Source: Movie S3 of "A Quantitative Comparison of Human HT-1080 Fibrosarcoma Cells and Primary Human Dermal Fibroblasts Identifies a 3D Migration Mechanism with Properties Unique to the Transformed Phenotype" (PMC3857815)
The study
The authors embed tumour cells or normal fibroblasts in a defined hydrogel and compare their shape, adhesion, cytoskeleton and movement. The gel is poly(ethylene glycol) crosslinked with peptides that matrix metalloproteinases can cut, and it carries the adhesion peptide RGD. Its mesh is only tens of nanometres wide.

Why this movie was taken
It is a close-up, untreated example of HT-1080 behaviour in the base gel (shear modulus 220 Pa, 1000 µM CRGDS), following a cell over several hours, including division and what follows. It is a single greyscale transmitted-light panel labelled "HT-1080s", with no fluorescent marker described. The gel is thick, so cells at other depths can look blurred or ringed. One frame every 10 min; 45 frames; printed clock in h:min from 00:00 to 07:19. Scale bar 25 µm. The caption does not say whether frames are single planes or projections.

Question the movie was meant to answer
How do HT-1080 cells in this gel behave over time, in shape, protrusions, division and position?

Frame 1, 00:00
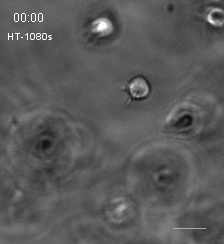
The system is a single HT-1080 fibrosarcoma cell enclosed on all sides by gel. Its integrins can grip the tethered RGD, actin can push out protrusions, and actomyosin can pull on them or squeeze the cell body. Because the mesh, tens of nanometres wide, is far smaller than any cell process, the cell has to cut the crosslinks with its matrix metalloproteinases, push the soft gel aside, or do both. On flat plastic, HT-1080 cells usually spread and become spindle-shaped; whether they elongate, stay round, divide or travel when confined in three dimensions is what the movie tests.

At the start, the in-focus cell is rounded, about 17 µm across, with a smooth outline and granular cytoplasm. It is not featureless: two thin processes, roughly 5 µm long, reach into the gel from the same side, so protrusive activity is already polarised. They are probably actin-based and may be probing or gripping the matrix, but without a marker neither their adhesion nor local proteolysis can be seen. One frame also cannot tell whether they are extending, retracting or left behind by earlier movement. The round shape could mean weak spreading under confinement or approaching mitosis; no cleavage furrow is present. Neighbouring cells lie at other depths, so their shapes cannot be judged reliably.

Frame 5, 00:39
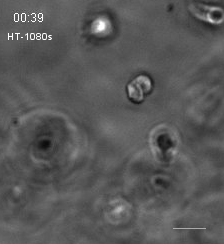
The central HT-1080 cell divides, which favours approaching mitosis as the reason for its round shape at the start. It withdraws both thin processes by 00:19 and is smooth and rounded at 00:29. By 00:39 a boundary separates two closely apposed daughters, with a deeper cleft on one side. Mitotic rounding usually combines reduced adhesion, cortical actomyosin tension and osmotic pressure, and a RhoA-driven actomyosin ring then cuts the cell. Cleavage within about 10 min fits that machinery, so the gel evidently leaves enough room for it. Whether a midbody still joins the daughters cannot be seen.

A neighbour at another depth, meanwhile, travels about 20 µm, roughly 0.5 µm/min. At 00:19 it has two protrusions; by 00:29 one dominates and the body has turned to follow it, as if competing fronts had resolved into one. It is probably cutting or deforming the gel, but the frames cannot separate the two. Another cell, at the field's edge, lengthens a broad process while its body barely moves.

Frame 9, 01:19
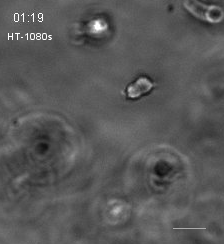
The two daughters re-enter a protrusive state about 40 min after cleavage. They first stay rounded: their boundary is indistinct at 00:49, then two lobes are clear again at 00:59. That return argues against lasting furrow regression, and overlap in depth could explain the gap. By 01:19 the pair is longer and each outer end carries a short process, pointing away from its sister. This fits mitotic exit, when cells usually relax cortical tension and restore Rac-driven actin and integrin adhesion. Protrusion is probably biased away from the shared contact, though a midbody could still join them.

A migrating neighbour covers another 20 µm or so, tapered end first. Its body advances slowly until 01:09, then apparently jumps about 10 µm, as if rear contraction or a gel constraint gave way. Its image now overlaps that of a cell at another depth, so both the jump and any contact are uncertain. A third cell extends a forked process by several micrometres while its body barely moves, so protrusion alone does not guarantee translocation.

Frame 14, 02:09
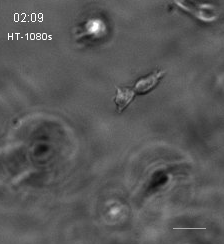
The two daughters spread by pulling apart, each led by its outer end. Between 01:19 and 01:39 the pair lengthens from about 26 to 39 µm as both outer poles put out several short processes. Elongation then slows, reaching about 46 µm by 02:09, while the link between the sisters thins to a narrow neck. Opposed traction on RGD, probably through integrins and actomyosin, would stretch the pair this way and could help break any remaining midbody; the neck may hide one, so abscission is unproven. The sisters differ in shape: one becomes a slim spindle, the other fans out with competing prongs, perhaps still choosing a front. The round state was therefore mitotic, not a lasting effect of confinement.

The migrating neighbour slows almost to a stop after its jump. It looks compact at 01:39, but its image then lies over the core of the ringed object at another depth, so true rounding cannot be judged. From 01:59 it sends out a tapered process while its body moves only a few micrometres, so a new front forms before the body follows. At the field's edge, an elongated cell's rounded rear advances roughly 5 µm behind its extending front. The forked cell still barely translocates.

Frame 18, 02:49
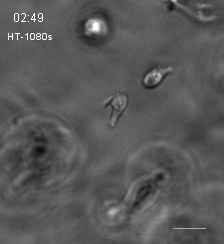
The two daughters separate: their link narrows to a thread by 02:39 and is gone by 02:49, leaving a gap of about 16 µm. This is probably the end of cytokinesis, roughly two hours after cleavage. ESCRT-III usually makes the cut, but rupture under traction is a real alternative: in human fibroblasts whose midbodies had dissolved, migration forces alone broke the bridge [PMC5823655]. In HeLa cells, by contrast, bridge tension delays the cut [PMC9730121]. An invisibly fine strand cannot be excluded. The outer tips shift only 2-3 µm over those last 10 min while the inner ends spring back, so the pair was under tension and anchored at its outer ends. One sister recoils into a teardrop with a single leading process; the other keeps two diverging prongs, its front still unresolved.

The forked neighbour loses its processes between 02:39 and 02:49 and looks round, which could be retraction, pre-mitotic rounding or loss of focus. The out-of-focus neighbour's body moves along its tapered process by roughly 15 µm, uncovering a small dark bulb behind it. The bulb lies at the centre of the ringed object that has been there since the start, so it is probably that separate object rather than a constricted rear.

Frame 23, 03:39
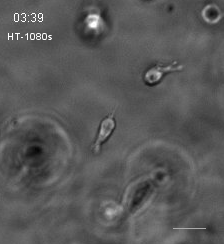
The two sisters now behave differently: one migrates, while the other extends a process without following it. The two-pronged sister resolves its competing fronts: it keeps both until 02:59, then has lost the side prong by 03:09. Its body then advances about 15 µm over roughly 20 min along the surviving process, away from its sister, before slowing by 03:39 as the tip keeps reaching forward. Loss of the competing anchor probably let actomyosin pull the body forward. A fine trailing thread, up to about 10 µm long, resembles a retraction fibre still gripping the gel. The teardrop sister lengthens its process by about 8 µm and branches its tip, yet its body stays put. Its traction may be too weak, or the gel path too narrow for the nucleus.

The formerly forked neighbour repolarises: round until 03:09, it pushes out a new process on a different side by 03:19 and shifts about 4 µm toward it by 03:39. Its rounding was therefore probably retraction between two fronts, not mitosis.

At the field's edge, the elongated cell's process parts from its rounded rear end by 03:09. About 25 µm of clear gel then separates a round profile from a tapered remnant, which leaves the field over the next 20 min. A front may have snapped off and kept moving, as HT-1080 fragments do in a companion movie, or a migrating cell may have left a round one it overlapped. The out-of-focus neighbour has stalled.

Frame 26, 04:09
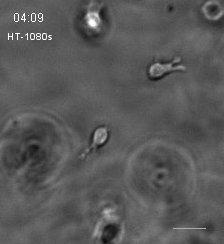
The leading sister appears to steer by choosing between branches of its own front. Its tip forks by 03:49, the prong turned away from its original path lengthens by 03:59, and the other fades to a stub by 04:09. Its body advances about 9 µm, mostly early, then pauses as the surviving process grows a knobbly tip. Its trailing thread disappears by 04:09, consistent with rear adhesions releasing, and the body becomes more oval.

The teardrop sister now follows its process: the body creeps about 5 µm toward thicker prongs whose tips advance less. Its earlier stall therefore looks like delayed pulling rather than an inability to translocate. The repolarised neighbour keeps extending its new process, but its body shifts only 1-2 µm, so it too is building a front before moving.

The out-of-focus neighbour shortens and moves about 20 µm by 03:49, nearly 40 µm over the interval, averaging over 1 µm/min. Rear release or an opened gel path could explain the burst. The ringed object it had overlapped stays in place.

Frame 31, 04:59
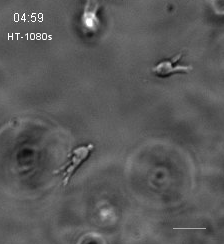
The leading sister turns probing into steady migration. Its body travels about 19 µm (roughly 0.4 µm/min), starting slowly, moving fastest between 04:29 and 04:49 at about 0.6 µm/min, then slowing. The front first lengthens as a beaded process whose tip is already doubled by 04:19, then opens into separate prongs by 04:39. During the fastest phase the rounded body stretches forward and fills the process base, so the nucleus is probably being drawn into a path the front has opened. The tips advance at least as far, so this is translocation, not just recoil onto a fixed anchor. The two prongs persisting at 04:59 show that a single front is not required to move, which weakens the earlier idea that losing one is the trigger. By 04:59 a small bulb caps the rear, possibly a contracting tail or a bleb.

The teardrop sister creeps another 5-6 µm, bringing its body up to the fork between its prongs while a short tail forms behind. Pull from both branches may be dividing its traction.

The out-of-focus neighbour moves out toward the field's edge.

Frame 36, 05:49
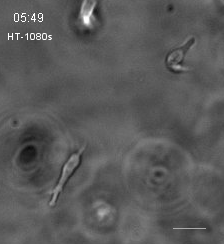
Both sisters now commit to one of two competing branches, but by different routes. The leading sister's front advances steadily, about 19 µm in all (roughly 0.4 µm/min), while its side prong fades and is gone by 05:39. Its body moves in steps: about 6 µm by 05:19, while both prongs remain, then a near pause, then about 4 µm more as it narrows into a spindle by 05:49. Losing a branch is therefore not needed for movement, though it may ease the later step. The rear bulb becomes a thin tail whose tip shifts little while the cell lengthens from about 33 to 50 µm; a stretched, still-anchored tail now looks likelier than a bleb.

The teardrop sister turns instead. Its previously thinner prong widens from 05:09, and by 05:49 the body has moved about 12 µm into it. The other prong persists as a remnant with its tip nearly fixed, so the old front has become a side or rear attachment. Actomyosin and the nucleus probably followed the more widely opened gel path, ending the suspected tug-of-war.

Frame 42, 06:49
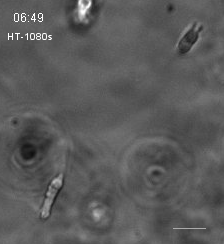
Both sisters now move by widening a process and then feeding the body into it. The leading sister first lets go behind: its tail shortens until little is left by 06:09, supporting the stretched-tail reading, while its body advances about 13 µm by 06:19. A short bent tuft then trails the body until 06:39, probably a remaining rear attachment. The body nearly stops, rounded at the base of a narrow process. The front loses a small side prong by 06:29 and thickens, and by 06:49 much of the body has flowed into it. The nucleus was probably held at the entrance until actin and perhaps protease activity widened the path and contraction pushed it in. The cell shortens from about 50 to 35 µm because its rear gains on its front.

The teardrop sister loses its remnant prong by 05:59, confirming its choice, and draws in a small rear knob by 06:09. Its body fills the remaining process and becomes a cylinder by 06:19 while the rear holds its place; the rear then advances again by 06:49. Its body moves about 16 µm overall, while the tip forks into two new short prongs. Its darker appearance suggests a change in depth.

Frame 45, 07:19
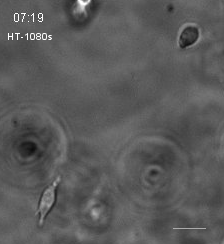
The two sisters end in opposite states: one stays elongated and polarised, while the other gives up its protrusions. In the leading sister, the bulk of the body shifts about 10 µm forward by 06:59, turning a rear-heavy rod into a spindle. This probably includes the nucleus and continues the feeding of the body into the widened path. The body then nearly stops while the front forks again and its main tip gains about 5 µm, mostly by 07:09. Behind it a beaded tail, already present at 06:59, keeps its tip within about 3 µm through 07:19, so it looks like a rear still attached to the gel rather than a new backward protrusion.

The teardrop sister broadens from 06:59 and loses both prongs between 07:09 and 07:19, becoming a smooth oval about 19 µm long with a slightly tapered rear, its centre only 4-5 µm farther on. Released front adhesions plus cortical contraction would explain this, though turning along the viewing axis could hide processes. Mitosis is unlikely less than seven hours after its birth, so roundness alone does not identify dividing cells here.

The repolarised neighbour's body has followed its newer process almost out of the field, so its earlier round state was also a pause between fronts.

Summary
HT-1080 cells in a mesh finer than their processes must grip RGD, open space by proteolysis or deformation, and pull their bodies forward. The rounded cell at 00:00 withdraws two processes by 00:19 and cleaves by 00:39. Its daughters resume protrusion by 01:19, pull apart at their outer ends, and lose their visible link by 02:49, recoiling as it goes. Both then extend and select branched fronts, with bodies following in steps and often widening a process before entering it. The leading sister migrates repeatedly from 02:59 and remains spindle-shaped. The other branches, turns into one prong by 05:49, advances, then becomes a smooth oval by 07:19. The sisters' centres move from about 20 µm apart at 02:09 to about 160 µm. One neighbour loses its forked front by 02:49, is round for about 20 min, then grows a process on a new side by 03:19 and follows it about 17 µm by the end. Blurred neighbours shift by about 7-20 µm in differing directions, so they show no common gel drift.

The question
HT-1080 cells here switch between round and elongated states, divide, extend branching processes and travel, often unevenly. The movie answers this clearly for one family: rounding and cleavage at 00:29-00:39, spreading to 02:09, separation at 02:49, and migration thereafter, especially 04:29-04:49 and 06:39-06:59. From 02:09 to 07:19 the sisters' net displacements are roughly 95 and 50 µm, or about 0.3 and 0.15 µm/min. It answers only partly for the population, because most neighbours are out of focus and depth is unmeasured. This movie alone cannot establish adhesion, protease dependence or differences from fibroblasts. In the study's companion movies, HT-1080s given a metalloproteinase inhibitor stay nearly in place, and with a myosin II inhibitor they move less than controls although some still extend long processes.

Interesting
1. The division may preserve direction. The mother's processes at 00:00 face the side where one daughter's prongs appear by 02:09, and the sisters then travel almost oppositely. Residual adhesions, opened gel tracks or sister repulsion could guide them. Confidence is low, from one division; track many divisions with membrane and integrin labels, and ablate one sister.

2. Migration may help finish division, or may delay it. The thinning link and recoil at 02:39-02:49 strongly suggest tension. Traction can rupture the bridge in human fibroblasts [PMC5823655], but in HeLa cells bridge tension inhibits ESCRT-III assembly and abscission [PMC9730121]. Image midbody, ESCRT-III and embedded beads while varying RGD or inhibiting myosin after furrowing.

3. The nucleus may gate migration. Bodies pause at process bases, then enter once these widen (05:49-06:59). Stepping is well supported; the nuclear explanation is moderately likely, since HT-1080 nuclei in collagen also alternate slow phases with bursts of nearly 0.9 µm/min as they regain their shape [PMC6627020]. Combine nuclear labelling with a fluorogenic protease substrate, then inhibit metalloproteinases, soften nuclei by reducing lamin A/C, or vary gel crosslinking.

